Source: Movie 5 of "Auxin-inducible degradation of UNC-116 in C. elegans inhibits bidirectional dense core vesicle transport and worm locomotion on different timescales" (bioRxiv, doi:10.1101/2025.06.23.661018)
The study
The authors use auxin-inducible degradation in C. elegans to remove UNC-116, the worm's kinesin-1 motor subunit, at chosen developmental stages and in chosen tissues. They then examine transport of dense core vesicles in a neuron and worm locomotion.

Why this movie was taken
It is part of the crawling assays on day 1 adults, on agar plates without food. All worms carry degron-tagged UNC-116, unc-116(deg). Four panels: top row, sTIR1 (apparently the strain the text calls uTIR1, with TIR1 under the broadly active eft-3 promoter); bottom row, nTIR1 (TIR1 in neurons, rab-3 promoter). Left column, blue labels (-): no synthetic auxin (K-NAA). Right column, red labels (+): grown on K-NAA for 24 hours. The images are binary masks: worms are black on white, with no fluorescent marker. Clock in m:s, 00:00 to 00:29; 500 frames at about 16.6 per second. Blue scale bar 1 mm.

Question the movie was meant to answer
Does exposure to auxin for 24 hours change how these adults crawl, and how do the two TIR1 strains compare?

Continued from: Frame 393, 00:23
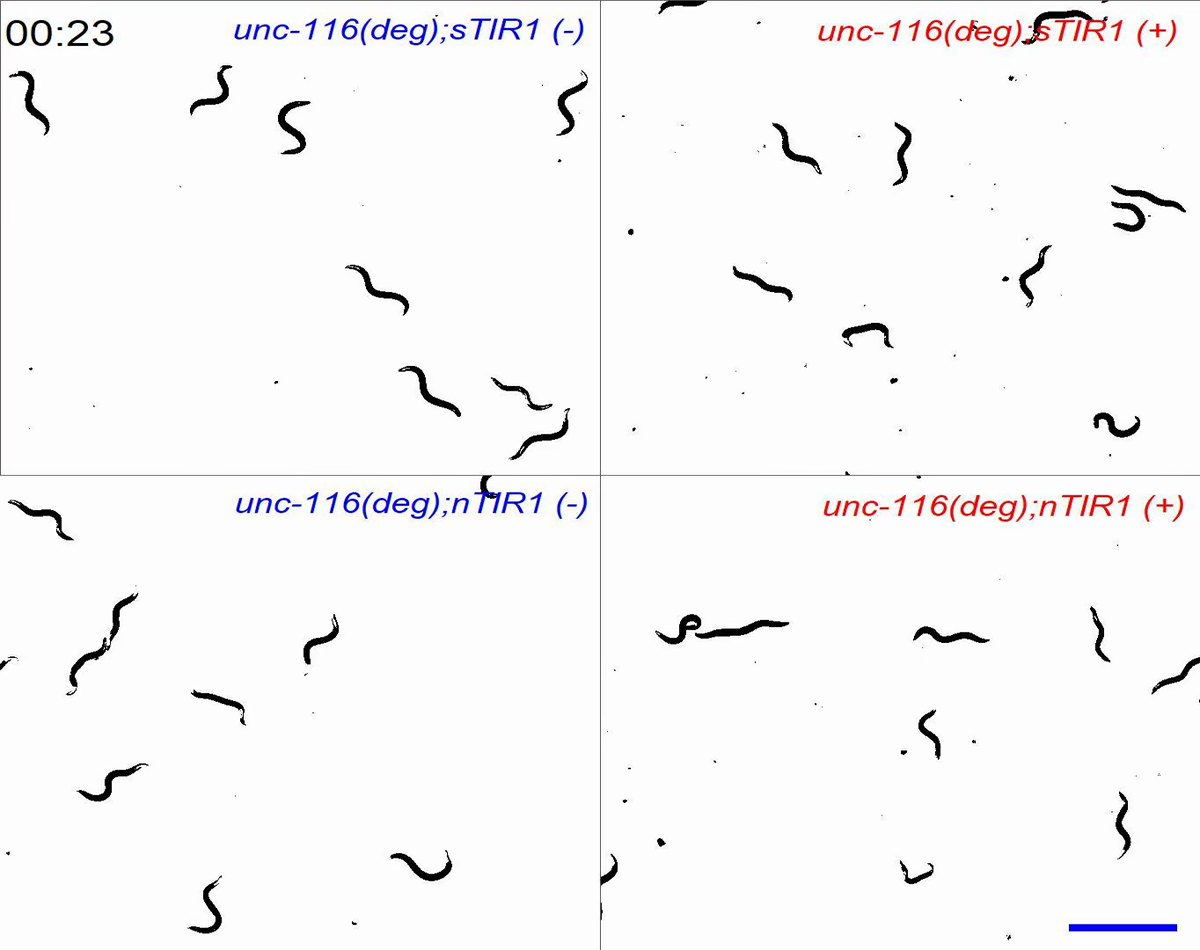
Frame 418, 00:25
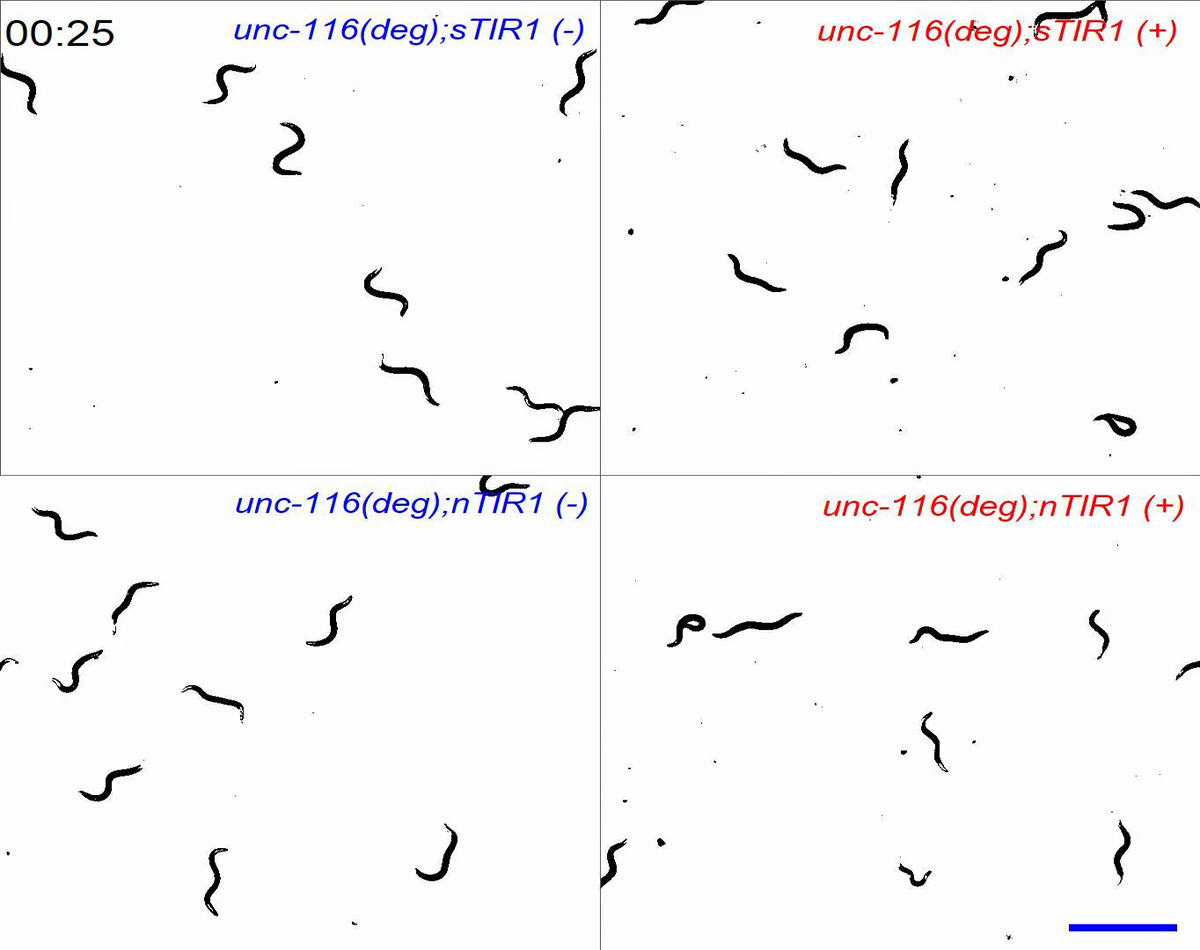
Untreated worms in both strains are again passing bends along the body. In sTIR1, one S inverts into its mirror image as the worm advances about 0.24 mm, a clear half-cycle of dorsoventral alternation. Most siblings gain about 0.15-0.25 mm, though one hooks an end almost in place, probably steering.

K-NAA-treated sTIR1 worms come close this time: several gain about 0.15-0.2 mm, one while reversing its bends, and the recently straightened worm rebuilds a curve with about 0.1 mm of travel. Wave propagation therefore survives a day of broad K-NAA-driven degradation, however complete it was. Another worm closes its S into a loop in about a second, so neuromuscular drive can be fast and strong, while a C-bent worm stays put.

In nTIR1, about five untreated worms now gain 0.2 mm or so and two hardly move. One treated worm runs about 0.25 mm, another gains 0.16 mm and a third glides out of view, but the rest shift 0.1 mm or less and the coil persists. The slow controls at 00:23 thus look more like pausing than a fixed strain defect, though auxin-independent degradation is not excluded.

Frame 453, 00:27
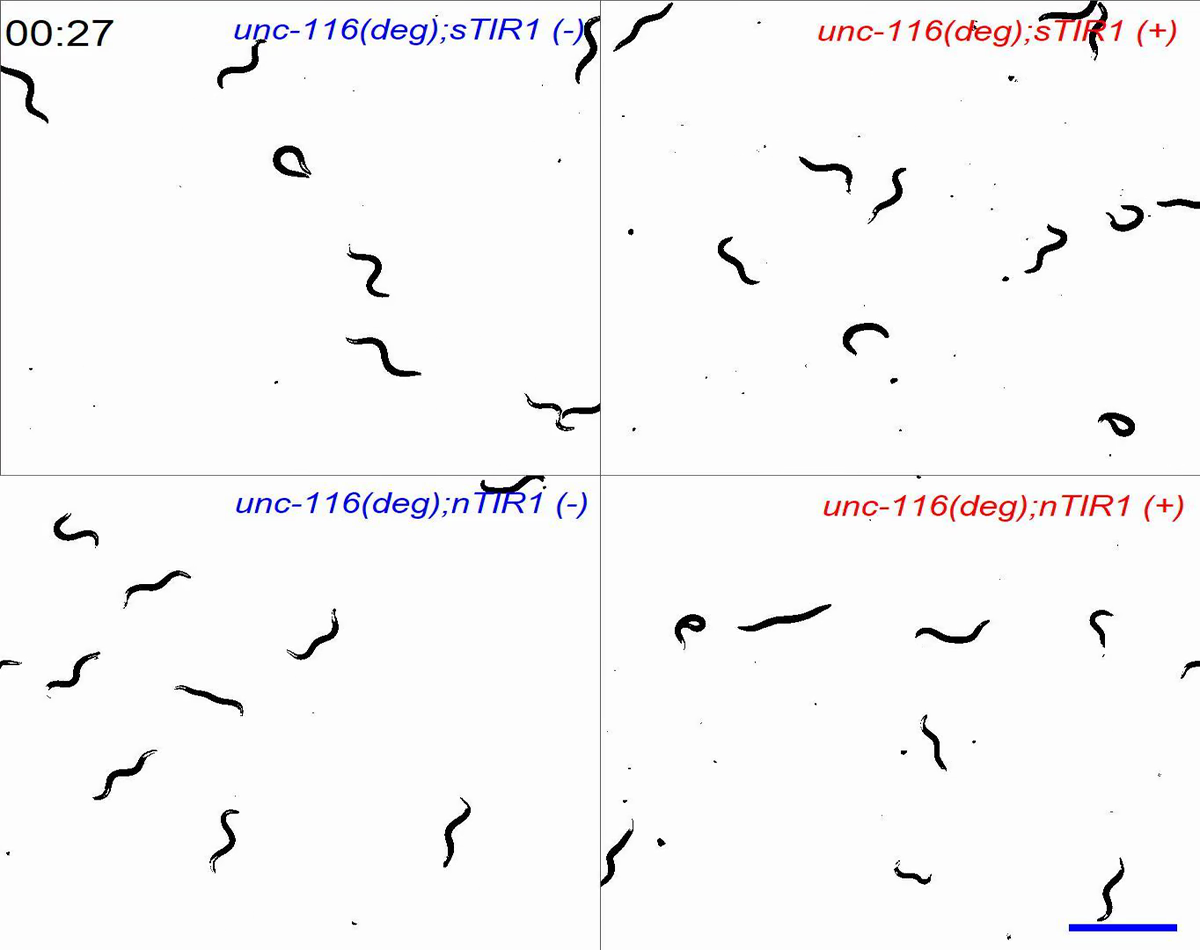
Untreated worms again show the two parts of off-food roaming. In sTIR1, one animal rolls its S through a C into a closed loop within two seconds, probably an omega turn, while most siblings pass bends along and gain about 0.2-0.35 mm. In untreated nTIR1, one worm runs 0.4 mm and three more gain 0.2-0.3 mm. Another curls into a C and two hardly move.

K-NAA-treated sTIR1 worms overlap with these: several gain about 0.2 mm. The loop formed at 00:25 is held, though, a C-bent worm curls further in place and another hardly changes, so a larger share of their bending yields no travel.

Treated nTIR1 worms split sharply. One runs about 0.4 mm, as far as the best untreated sibling, and another about 0.27 mm, so some retain full wave drive. One inverts its crest into a trough with little advance, one stays still and the coil persists. Neuronal UNC-116 loss may make runs rarer without capping speed, but pausing could do the same.

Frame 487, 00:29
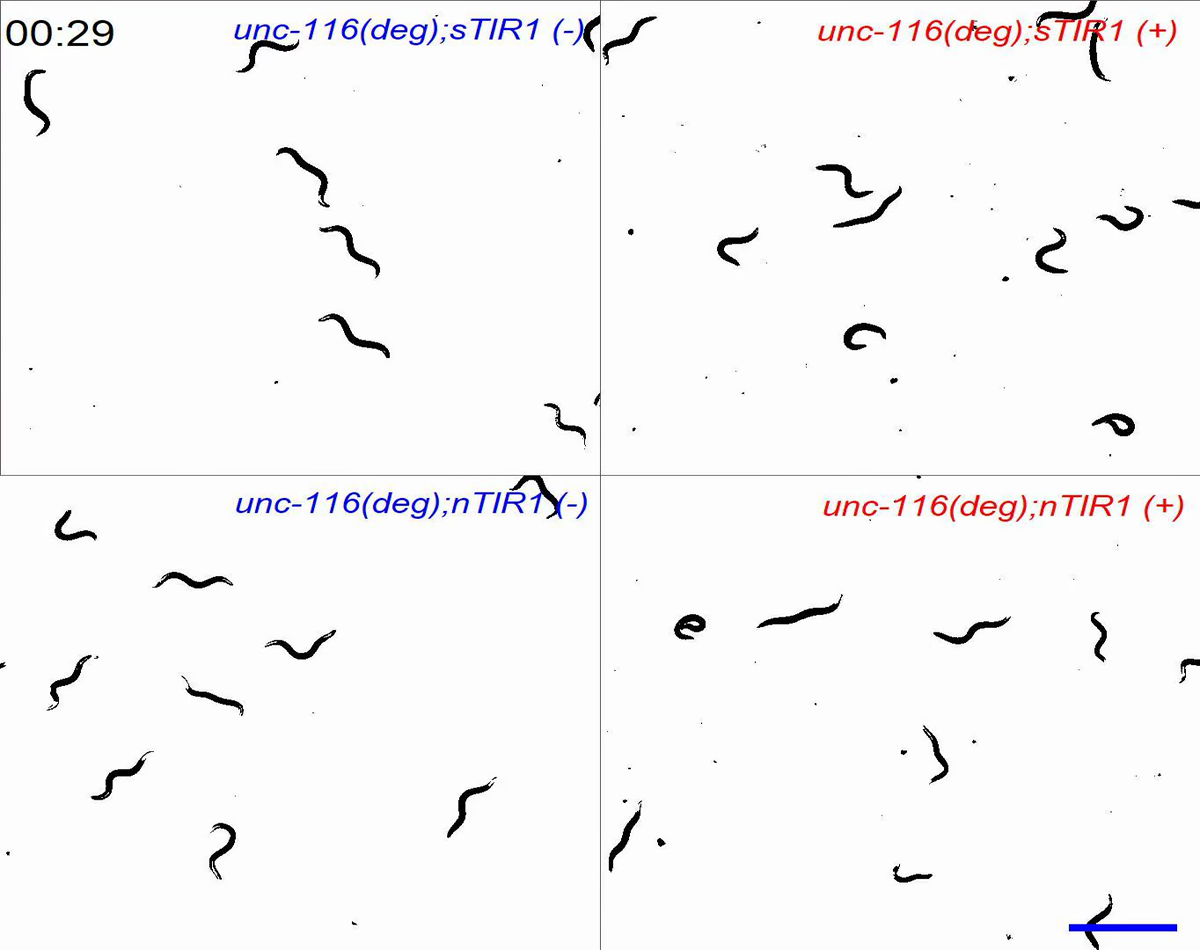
Untreated sTIR1 worms finish a turn and return to crawling: the loop closed at 00:27 opens within about a second and becomes an S, as expected when one-sided contraction gives way to alternation. Siblings gain about 0.25-0.33 mm. The treated sTIR1 loop from 00:25 stays closed, a C-bent worm barely changes and another tightens its C, while several others travel about 0.15-0.25 mm. Longer-held turns could follow poor synaptic or peptide supply after UNC-116 loss, but so few turns cannot establish that.

In untreated nTIR1, three worms gain about 0.28-0.36 mm and three hardly move. One treated worm gains about 0.3 mm as it leaves and three others about 0.15-0.2 mm, while a hook becomes an S almost in place and the coil persists, drawing in its free end.

Over the clip, K-NAA-treated worms keep generating bends but crawl at about half the untreated speed in both strains: roughly 0.06 against 0.13 mm/s in sTIR1 and 0.05 against 0.10 mm/s in nTIR1. Individuals overlap more in nTIR1, so that contrast is less certain, but neuronal loss alone could account for much of the slowing.

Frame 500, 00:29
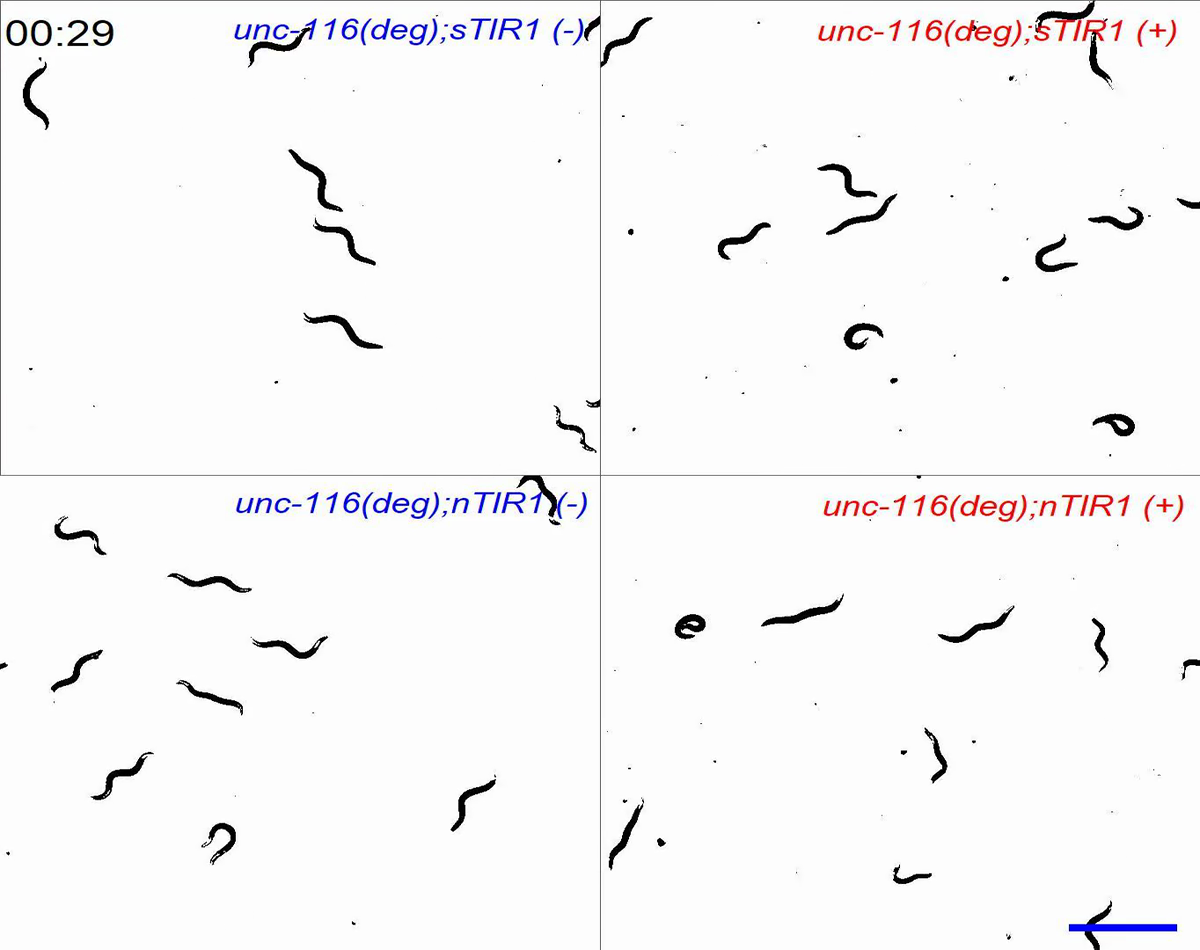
Untreated worms keep passing bends along their bodies to the end. In about 0.8 s, four sTIR1 worms slide 0.09-0.13 mm while another turns its S into a C. In nTIR1, three move 0.1-0.16 mm, a hooked one unfolds into an S as it shifts, another tightens into a U, and several hardly travel.

K-NAA-treated sTIR1 worms still contract and relax: a hook opens into an S with about 0.08 mm of travel, one C tightens further, and another worm slides a similar distance. The loop from 00:25 remains closed, now for about five and a half seconds, longer than any untreated curl in the clip, and a neighbouring C barely changes. Treated nTIR1 worms gain 0.06 mm at most and keep their postures, the coil included.

Bending without matching travel fits a circuit weakened by UNC-116 loss, though under a second cannot separate that from pausing. The brief nTIR1 contrast here runs the same way as the clip as a whole.

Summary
Adult worms crawl by passing alternating dorsoventral bends along the body. Motor neurons drive these bends, and their synapses depend on cargo carried by motors such as kinesin-1. Depletion preceded filming, so the movie shows its outcome, not its onset.

Untreated sTIR1 worms crawled steadily, about 0.13 mm/s throughout, and resolved turns into crawling (curl and release at 00:09-00:11; loop at 00:27, S by 00:29). Untreated nTIR1 worms mixed runs with stalls, notably at 00:06 and 00:23, and averaged about 0.10 mm/s. Treated sTIR1 worms averaged 0.06 mm/s and treated nTIR1 worms 0.05 mm/s, with over half their time nearly stationary. The two treated groups failed somewhat differently. sTIR1 worms reshaped their bodies as much as untreated siblings and were tightly curled about three times as often (13% against 4% of the time). Most nTIR1 worms curled no more than controls; many held one posture while a few ran (00:18-00:29).

Two treated nTIR1 worms did coil. The small one closed a loop by 00:02 and opened it by 00:16. The upper-left one began hooked, tightened to a loop by about 00:14 while a neighbour slid over it, and ended as a spiral.

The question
Yes, within this clip: after 24 hours on auxin, adults of both strains crawl at about half the untreated speed, without being paralysed. The drop is similar in size (to roughly 0.44 of control in sTIR1 and 0.51 in nTIR1), and treated nTIR1 worms are no faster than treated sTIR1 worms, so loss in neurons could by itself account for most of the slowing. The nTIR1 estimate is less certain, because untreated worms vary and the groups matched at 00:23. The swimming clip of the same strains agrees: at 29 s two untreated nTIR1 worms had made about 40 body bends each, while all but one treated nTIR1 worm had made 13 or fewer. Auxin itself is an unlikely sole cause: in a crawling clip after 72 hours, wild-type worms moved about 0.17 mm/s with or without K-NAA, and treated sTIR1 worms hardly at all. Degron worms lacking TIR1 were somewhat slower on K-NAA there (0.12 against 0.18 mm/s, few worms), so a small side effect is not excluded. With few worms and 29 seconds, and with UNC-116 itself unseen, the exact size and any non-neuronal share stay open.

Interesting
1. Two treated worms wind up without travelling. The upper-left nTIR1 worm goes from hook to spiral within 0.1 mm over the whole clip. The central sTIR1 worm bends first one end, then the other, until about 00:20, then draws into a C by 00:29. One-sided drive may persist when the wave is not restarted. Poor GABA inhibition alone is a weaker guess, because worms lacking GABA transmission undulate slowly but still alternate (PMC7986531). The winding is clear; the cause is not. Calcium imaging of dorsal and ventral muscle would test it.

2. Treated sTIR1 worms contract and relax quickly (S to loop in about a second at 00:24-00:25) yet hold some curls longer, up to about six seconds against under three in untreated siblings, and seldom run. This points to wave coordination or command state rather than muscle strength, with moderate confidence. Curvature maps with head-tail tracking, plus optogenetic drive of forward command neurons, could separate them.

3. Treated nTIR1 worms differ greatly: one central worm keeps the same posture from about 00:16 to 00:23 while a sibling averages 0.11 mm/s, near control pace. In the swimming clip too, one treated nTIR1 worm bends at a normal rate. Depletion may be uneven, or some worms may be pausing; confidence is low. Measuring residual UNC-116 in individually tracked worms over several minutes would distinguish these.

